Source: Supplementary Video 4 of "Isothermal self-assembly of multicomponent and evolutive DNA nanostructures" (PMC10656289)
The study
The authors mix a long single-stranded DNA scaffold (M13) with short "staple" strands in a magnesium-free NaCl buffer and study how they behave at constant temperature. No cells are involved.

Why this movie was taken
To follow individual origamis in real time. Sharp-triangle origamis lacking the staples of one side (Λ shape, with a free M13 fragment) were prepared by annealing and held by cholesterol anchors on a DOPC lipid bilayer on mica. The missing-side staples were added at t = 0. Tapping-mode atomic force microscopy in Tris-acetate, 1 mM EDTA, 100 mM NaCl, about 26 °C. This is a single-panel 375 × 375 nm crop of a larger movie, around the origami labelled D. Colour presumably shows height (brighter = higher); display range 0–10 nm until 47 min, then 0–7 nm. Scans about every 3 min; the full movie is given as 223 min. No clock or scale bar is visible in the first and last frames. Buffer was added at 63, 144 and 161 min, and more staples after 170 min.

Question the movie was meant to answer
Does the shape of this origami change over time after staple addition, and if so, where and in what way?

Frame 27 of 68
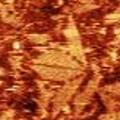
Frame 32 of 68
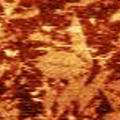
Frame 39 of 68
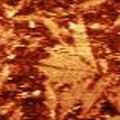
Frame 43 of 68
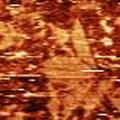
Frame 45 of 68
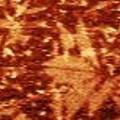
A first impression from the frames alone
The missing side may assemble as a bar first and then swing into place like a gate. Seen: taken one by one, the strands in the gap look like disconnected attempts, but in order they form a nearly one-way rotation. The patch or wedge lies almost flat, pointing away from the upright arm (27-33), slants at roughly 45° (39-41), is steep (45-46), stands about vertical (47-54), and then leans toward the upright arm's tip as the broad closed side (56-57). By eye the long axis turns by more than 90°. Inference: a partly paired, already stiff piece of the third side may form early in a wrong orientation and reach register by pivoting, instead of a floppy strand zipping up in place. The slow step would then be rotational search and anchoring, not first staple binding. Caveat: the bar touches the outer bar in 39-41 and breaks up near 43, so its identity is not continuous and loose DNA could contribute to the early frames.

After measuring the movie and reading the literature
Missing triangle side swings round before locking in
In one of three DNA triangles watched by atomic force microscopy, a narrow bar of DNA in the open gap turned overall by about 110 degrees over roughly 100 minutes and ended as the closed third side, but it broke up once on the way, so it may not have been the same piece throughout.

The question is how the missing third side of origami D comes into place. Three needed tests are missing: a background null for the fit, fitted angles in B and C, and a survey of the other Λs. The turn is seen in 1 of the 3 origamis examined.

In D the gap first holds a thin strand with a patch, then a slanted narrow bar, then steep pieces, and finally a broad side leaning on the upright arm. A bar fit on tip-aligned medians gives 10 degrees in frames 27-33, 40 in 34-42, 72 in 45-48, 95 in 49-55 and 120 in 56-61 (rho 0.91 with non-overlapping medians, n = 11). The fit runs backwards at 35-37 and again at 45, and single frames are noisier (rho 0.79). A rank trend is also expected whenever a slow process starts wrong and ends closed.

The rigid 'gate' is not supported. At frames 43-44 the bar breaks up in scarred scans, and at 45-46 two short pieces stand there. The strip is 22-30 nm wide in frames 29-46 and 34-39 nm in 49-58, though bright gap area does not grow. My reading is a partly folded, tethered strip that remodels while it reorients. Foreign DNA in the crowded field could supply the early bar. That the material is the same throughout is untested, and so is the claim that rotation limits the rate.

Handling may contribute. The break (137-141 min) and steep pieces (144 min) bracket a buffer addition at 144 min, and closure (178-181 min) follows extra staples. But the 161 min addition gives no step, the rise from 10 to 40 degrees lies between additions, and the field-wide dip at 43-44 is not the deepest.

By eye neither other origami repeats it: B fills in along the final edge; C shows a flat strip in frames 54-61 and is closed one frame later.

The paper has most of this. Fig. 4d prints the sequence, and Fig. 4e pathway D draws a pre-folded outer strip moving inward. The text calls it folding parallel to the edge, which does not fit its own 125 min panel. Simulations already describe partly folded precursors and metastable traps. What is left is a modest description from one molecule. A useful test is faster scans of many Λ origamis at constant volume, with one staple of the missing side height-labelled.

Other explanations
1) Rigid pre-formed side pivoting like a gate (about 15%). For: the overall angle trend. Against: break-up at 43-44, two pieces at 45-46, width 22-30 nm before frame 47 and 34-39 nm in 49-58.
2) The early flat or slanted bar is foreign DNA and the real side first appears near frame 45 (about 30%). For: crowded field, a horizontal strand from the upper left meets the bar in 36-39, the break at 43-44. Against: the strand into D's corner, and similar position before and after the break.
3) Handling or the tip drives the steps (a trigger, compatible with the others; about 30% that it mattered). For: the break at 43-44 (137, 141 min) and steep pieces at 45 (144 min) bracket the 144 min buffer addition; dark-pixel fraction falls from 1.49% to 0.80% at 44 to 45; field correlation is 0.77 at 43 to 44; closure at 55-56 (178-181 min) is after the extra staples (after 170 min). Against: the 161 min addition (frame 50) gives no angle step (85, 90, 95 deg in 49-51); the rise from 10 to 40 deg lies between additions; the 55 to 56 fit step is only 10 deg; the field dip is not unique (0.65 and 0.62 at 21-23, 0.76 at 4 to 5, 0.72-0.76 at 65-68); scars at 43 precede 144 min; 3-frame medians blur timing.
4) Scan artefact only (under 5%): the shapes persist for many frames while the field stays correlated.

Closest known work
Nearest: PMC10656289 (opened, the source). Same origami, Fig. 4d-e pathway D, pre-folded outer strip then inward closure. Left as new: only the measured turn, the break-up at 43-44 and the narrow-to-wide strip in one origami.
PMC11001925 (opened, passages): simulated folding through a partly folded precursor that then orders, with metastable trapping in larger structures; no swinging triangle side in the passages read.
PMC9268156 (opened, passages): HS-AFM of whole origamis rearranging and tiles entering cavities on lipid bilayers; finished pieces docking, not folding of one side.
PMC9479157 and PMC12696799 (search abstracts only, not opened): nucleation and cooperativity of folding.
Lee Tin Wah et al. 2016 (supplement reference 6) was not found by search and not read.

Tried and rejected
Single-frame bar fit: sensitive to streaks and arms, replaced by medians with a stricter score. Template matching of crops to Movie 1: scores 0.2-0.4 and inconsistent positions, not used; the printed circle was used. The registration step in a check failed and was replaced by direct correlation. Frame differences show no duplicated frames. Gap area: no growth found, but the mask clips the bar; frame 61 width (66 nm) is contaminated. Dropped on re-check: the claim that the two largest angle steps lie next to additions; the fit does not show this (for example 0 to 45 deg at 37 to 38, and 10 deg at 55 to 56). Not run, with one call left: background null and fitted angles in B and C.

